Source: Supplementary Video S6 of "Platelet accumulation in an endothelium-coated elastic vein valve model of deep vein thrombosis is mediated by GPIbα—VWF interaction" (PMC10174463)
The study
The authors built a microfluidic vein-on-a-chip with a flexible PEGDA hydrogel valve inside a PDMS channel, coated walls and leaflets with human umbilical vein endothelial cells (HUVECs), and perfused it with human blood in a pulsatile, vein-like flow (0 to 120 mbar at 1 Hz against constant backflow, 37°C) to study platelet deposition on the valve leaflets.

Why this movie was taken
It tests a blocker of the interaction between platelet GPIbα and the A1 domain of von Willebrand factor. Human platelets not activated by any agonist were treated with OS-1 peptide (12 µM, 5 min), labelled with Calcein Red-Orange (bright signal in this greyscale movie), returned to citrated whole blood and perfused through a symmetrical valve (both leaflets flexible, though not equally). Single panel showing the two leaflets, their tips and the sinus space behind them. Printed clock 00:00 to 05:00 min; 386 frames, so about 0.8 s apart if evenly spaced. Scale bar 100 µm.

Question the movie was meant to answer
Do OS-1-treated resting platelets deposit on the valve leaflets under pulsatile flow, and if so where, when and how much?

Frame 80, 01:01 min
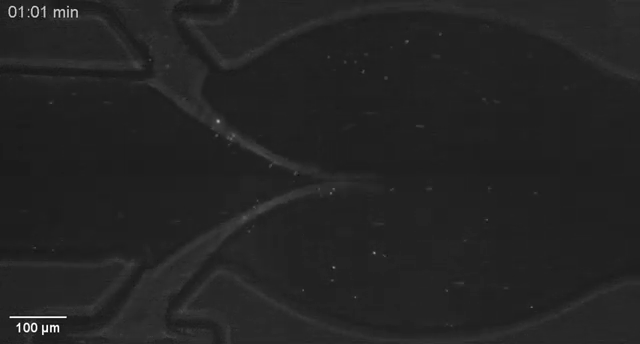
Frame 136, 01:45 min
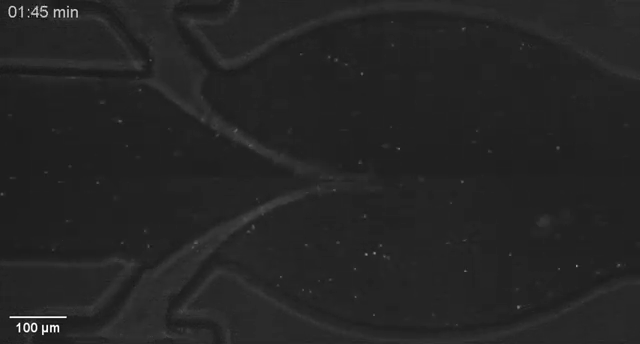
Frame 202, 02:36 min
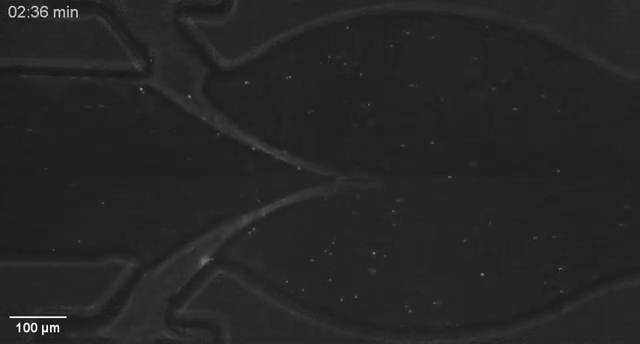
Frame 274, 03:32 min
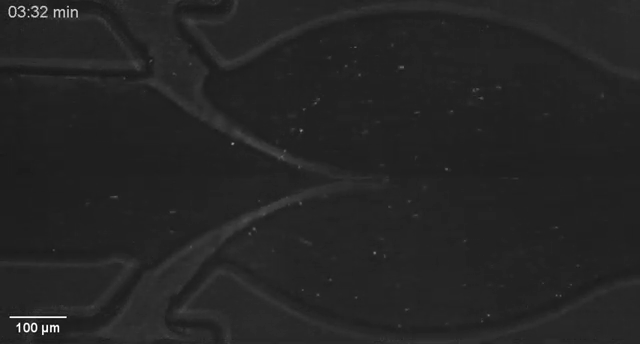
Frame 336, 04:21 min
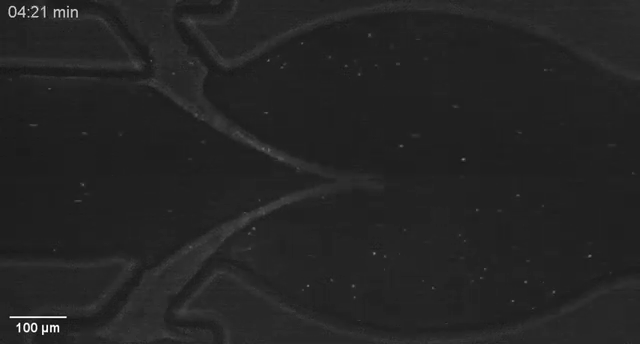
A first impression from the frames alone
Several platelets ride with a leaflet while standing roughly 10-15 µm off its visible face. Seen: these points swing with the leaflet through beats, yet dark space separates them from the bright leaflet band, and the offset looks similar open and closed. A free platelet should slip relative to the wall. Inference: they are held by something not visible here. Candidates are a part of the leaflet at another depth (tilt, taper or thicker foot), an unlabelled endothelial layer or lifted cell, or a tether such as a matrix, fibrin or von Willebrand strand. Tilt is the simplest explanation. If they are tethered, the contact is not ordinary wall adhesion, and OS-1 may not address it. The offset is estimated by eye.

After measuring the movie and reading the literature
Stuck platelets appear to float beside leaflets
Some platelets swing with a model vein-valve leaflet while appearing several micrometres away from its bright outline, probably because they sit on a part of the leaflet that the flat image does not show, though no depth measurement has tested this.

The question is whether some platelets in this blocked-platelet movie ride with a valve leaflet without touching it. They do ride with it and look separate from it. Whether the gap is real in three dimensions is untested, because the movie has no depth information.

I traced each leaflet's ridge through all frames and straightened the image along it. Flowing platelets vanish from the median and attached ones stay. I counted 12 off-face tracks present in both open and closed positions, some perhaps the same platelet twice. Nine of 12 keep their distance within about 0.9 µm between open and closed; three shift by 2-3.5 µm. The pair on the sinus side of the broader leaflet stands about 12 and 15 µm off the band, the bright lumen platelet on the slender leaflet about 10 µm, and the faint lumen point 9-12 µm. Within a phase the scatter is 0.3-0.5 µm. Wall-stuck dots stay still. The first reader's observation is right, except that the pair is there from the first frame and not every offset is the same open and closed.

What holds them is inferred. A part of the leaflet at another depth fits best. Offsets on the sinus side shrink towards the tip, as does the edge of a dark rim beside the band. Ten of 12 tracks lie on the same image side of both leaflets, as a shared tilt would give. In a sister movie with bright blood the gel shows a dark core with a broad graded shoulder, and the group's earlier leaflets began about 45 µm wide. Against this, a rim appears on every face and may be halo, one platelet lies inside its rim, two of 12 tracks are on the opposite face, three change offset, and sharpness gives no sign of a depth difference. A stiff cell or gelatin layer remains possible. A flexible strand should swing more than most of these do, but a taut one is not excluded.

Movie S1, with unblocked platelets, has four points that ride with a leaflet at a similar offset, while a still cluster beside it does not. The effect is thus not specific to the blocker. S3 shows no clear case; S7 and S8 could not test it.

The paper reports abolished deposition and no offset dots. Its small residual area is largest on the sinus side of the less flexible leaflet, where the pair lies; whether the pair was counted is unknown. The modest lesson is that regions drawn tightly to the visible face may miss attached platelets.

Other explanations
(a) Stiff unlabelled layer on the leaflet (endothelial cell, lifted monolayer or gelatin), about 20%. For: leaflets are coated with gelatin and HUVECs; cell-like material sits in the S1 pocket corner; S1 points stand off a thin, sharp leaflet line. Against: 10-17 µm is thick for a monolayer, and no cell outline is seen. Not excluded.
(b) Flexible tether (von Willebrand factor, fibrin, matrix), about 8%. For: von Willebrand strings recruit platelets; the S1 row looks string-like; 3 of 12 tracks shift by 2-3.5 µm between phases. Against: a 10-17 µm strand in reversing flow should swing more, and 9 of 12 hold within 0.9 µm. A taut strand fixed at both ends is not excluded. OS-1 and citrate make it less likely.
(c) Wall-adherent platelets near the leaflet, about 2% for the named points: wall-stuck points stay still. This fits the S3 points.
(d) Free platelets or compression artefact, about 2%: named points are found in 80-100% of frames.
(e) The pair may be debris present before filming (frame 1). This bears on identity, not on the offset.

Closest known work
Nearest opened: PMC7497694 (passages), the group's earlier uncoated valve; leaflets start at about 45 µm and taper, channel height 80-100 µm. Same in situ fabrication; the passages read do not describe off-face particles, tilt or depth section.
PMC10174463 (opened): the source; same device and movies, no offset points described.
PMC8652131 (opened, passages): von Willebrand strings anchored on endothelium recruit platelets under flow; a possible tether, but in the passages read no moving leaflet.
PMC11797557 (not opened, abstract opening only): von Willebrand factor-platelet tangles in valve-pocket-like flow.
What is left as new is only the count of off-face points that ride with the leaflet in this movie and in S1; no mechanism is new.

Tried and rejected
A first ridge trace jumped between leaflets; narrower corridors fixed it. A vertical gain of 0.68 for the upper lumen platelet looked like slip, but points at fixed s slide too; comparing with on-band points removed most of it. Sharpness as a depth test was uninformative, and pair A/B fits merged on one dot. The dark rim as proof of a hidden gel edge was weakened when a rim appeared on all four faces. An 'early lower lumen' track was captured by the band and dropped. Frames about 325-337 have a trace error on the lower leaflet and are not interpreted. Two single-window groups in a check were not counted.

